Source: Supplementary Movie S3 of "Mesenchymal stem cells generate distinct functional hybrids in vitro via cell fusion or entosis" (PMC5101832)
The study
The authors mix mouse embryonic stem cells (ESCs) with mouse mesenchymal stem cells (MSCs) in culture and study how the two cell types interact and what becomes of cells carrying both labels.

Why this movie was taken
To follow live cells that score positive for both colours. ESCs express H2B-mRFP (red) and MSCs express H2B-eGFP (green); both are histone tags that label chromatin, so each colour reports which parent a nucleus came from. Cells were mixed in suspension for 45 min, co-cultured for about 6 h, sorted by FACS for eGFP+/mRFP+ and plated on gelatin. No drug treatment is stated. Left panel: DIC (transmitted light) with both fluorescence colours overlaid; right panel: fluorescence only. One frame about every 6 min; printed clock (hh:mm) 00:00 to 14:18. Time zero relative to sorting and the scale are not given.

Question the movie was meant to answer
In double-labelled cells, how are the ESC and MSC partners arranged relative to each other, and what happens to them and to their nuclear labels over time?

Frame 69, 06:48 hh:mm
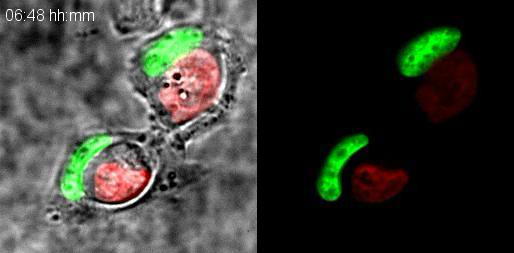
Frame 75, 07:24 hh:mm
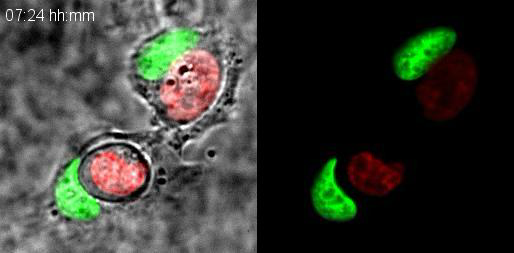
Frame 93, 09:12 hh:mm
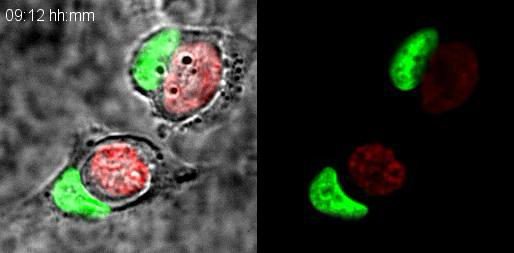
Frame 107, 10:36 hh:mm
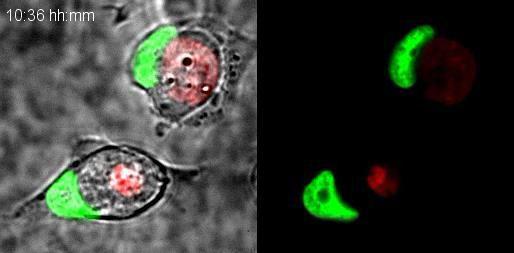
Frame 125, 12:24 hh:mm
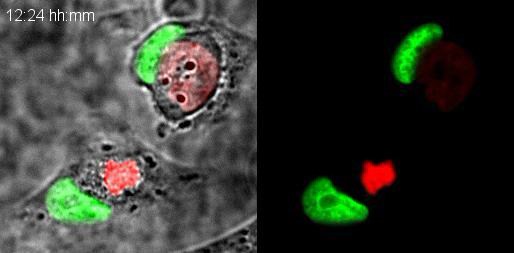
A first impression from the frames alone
Guest chromatin condenses in a prophase-like sequence before the guest body collapses. H2B-mRFP goes from speckles to coarse threads, then gathers into a compact cluster with a denser bar at about 09:42 to 10:12, while the oval cell body is still complete. The body is lost only at about 10:48. A thread stage and loss of the nuclear outline inside an intact, full cell look like mitotic entry. No clear alignment or separation follows. The guest may try to divide inside its host, fail, and then die. Entotic or other death with early chromatin compaction is the rival reading.

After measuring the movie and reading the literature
Swallowed stem cell may die mid-division
In one filmed case, a stem cell living inside another cell gathers its chromatin into a tight clump as if starting to divide, holds it for about 40 minutes without separating it, and then abruptly collapses.

The tests that would settle this are missing. No phospho-H3, spindle, nuclear envelope or caspase label exists, and no free stem cell is in view to control for light damage. What follows rests on one guest cell, 1 of the 2 in this movie, and 0 of 5 other movies repeat it.

The event itself is real. The lower guest's speckled chromatin coarsens to frame 100 and then gathers from about 1,900 to 870 pixels in 18 minutes, a ratio of 0.46. The strongest comparable fall is 0.92 in the upper guest and 0.80-0.86 in S4, S7 and S8. The host nucleus hardly changes meanwhile, and luma agrees. The body stays full until frame 108 and shrinks within three frames, so compaction leads collapse by roughly 40 minutes. The 'denser bar' is weaker than reported, because its edge falls on a compression block.

Is it mitosis? In S6 an internalised stem cell compacts its chromatin and divides. In S7 one dies with slow shrinkage and a smooth final nucleus. The S3 guest starts like S6, loses any visible nuclear outline, then stays a single mass to the end. I infer mitotic entry, a stall before anaphase and death, at about 60%.

Several results count against this. S6 compacts less sharply (0.70 over 26 minutes) and is saturated. S7 is only one death. Some red signal is lost during compaction. The body enlarges slightly before collapse, which swelling necrosis would also give. The guest nucleus was smaller and indented hours earlier. No plate or anaphase is seen. Death with early compaction therefore stays at about 30%, although published entotic condensation comes with a shrinking inner cell, not a full one.

The paper uses S3 for internalisation without histone exchange and lists guest division, killing and release separately. Figures 1-5 and Supplementary Fig. S3 do not count guest fates or show this sequence. The nearest opened paper shows mitotic and drug-arrested cells inside hosts, with inner-cell death as the main outcome. There mitosis comes before entry. What remains is one drug-free example of a guest that seems to start mitosis many hours after entry and dies before anaphase. The cause is untested, and S6 shows that enclosure need not block division.

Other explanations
1. Guest death with early chromatin compaction and no mitosis (pyknosis, entotic/lysosomal death, or swelling necrosis): about 30%. For: it ends in collapse; the nucleus was indented and smaller earlier; body area rises slightly, about 4450 to 5130 px, before collapse, which fits swelling necrosis; condensation belongs to published entosis stages. Against: those stages pair condensation with a shrinking, irregular, vacuolated cell; the S7 death shows no fast compaction; coarsening precedes compaction here.
2. Apoptosis: about 7%. For: rapid compaction. Against: no fragments or blebs; one ragged mass for 3.5 h. No caspase data.
3. Focus, display or compression artefact: about 3%. For: probable focus change at f107, bar edge on a block. Against: host nucleus and upper pair are steady through f100-103; luma and transmitted light agree.
If mitosis is real, the cause of the stall stays open: light damage, sorting stress, prior ill health of the guest or enclosure in the host. Nothing here separates them.

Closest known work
Nearest: PMC5505699 (opened in passages). Same: mitotic inner cells within live hosts, including prometaphase-arrested cells inside interphase neighbours under taxol, and inner-cell death as the main outcome. Differs: there mitosis or drug arrest precedes internalisation.
PMC5101832 (source, opened): guest division and guest death are both reported, as alternatives.
PMC10907354 (opened in passages): reports that 9% of MCF7 and 0.8% of MCF10A inner cells divide inside hosts, and abnormal mitoses in p53-mutant engulfed cells.
PMC5624876 (opened in passages): chromatin condensation in a shrinking inner cell. Differs: body size at condensation.
PMC9816111 (opened in passages): mitotic delay in the outer cell; inner cells phospho-H3 negative.
Overholtzer 2007 was not found in the open search and not opened.
Left as new: one drug-free example in which a guest internalised for at least 9.5 h appears to start mitosis and collapses before anaphase.

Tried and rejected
Bar as metaphase plate: edge on a compression block, mass nearly round. Brightness doubling at f109 as further condensation: area does not fall, coincides with collapse, saturated. Focus drift as cause of the area fall: host nucleus and upper pair steady. Body outline before f90: trace switches edges, discarded. Fast compaction in other guests: not in the upper guest, S4, S7 or S8. In S6 the lowest area ratios come late (0.36-0.51, f32-40), after division, when the signal is dim and flickering; not used as compaction. Anaphase after f109: none. Eight searches found no described drug-free guest mitotic stall followed by death; the search covers only titles and abstracts of open papers.

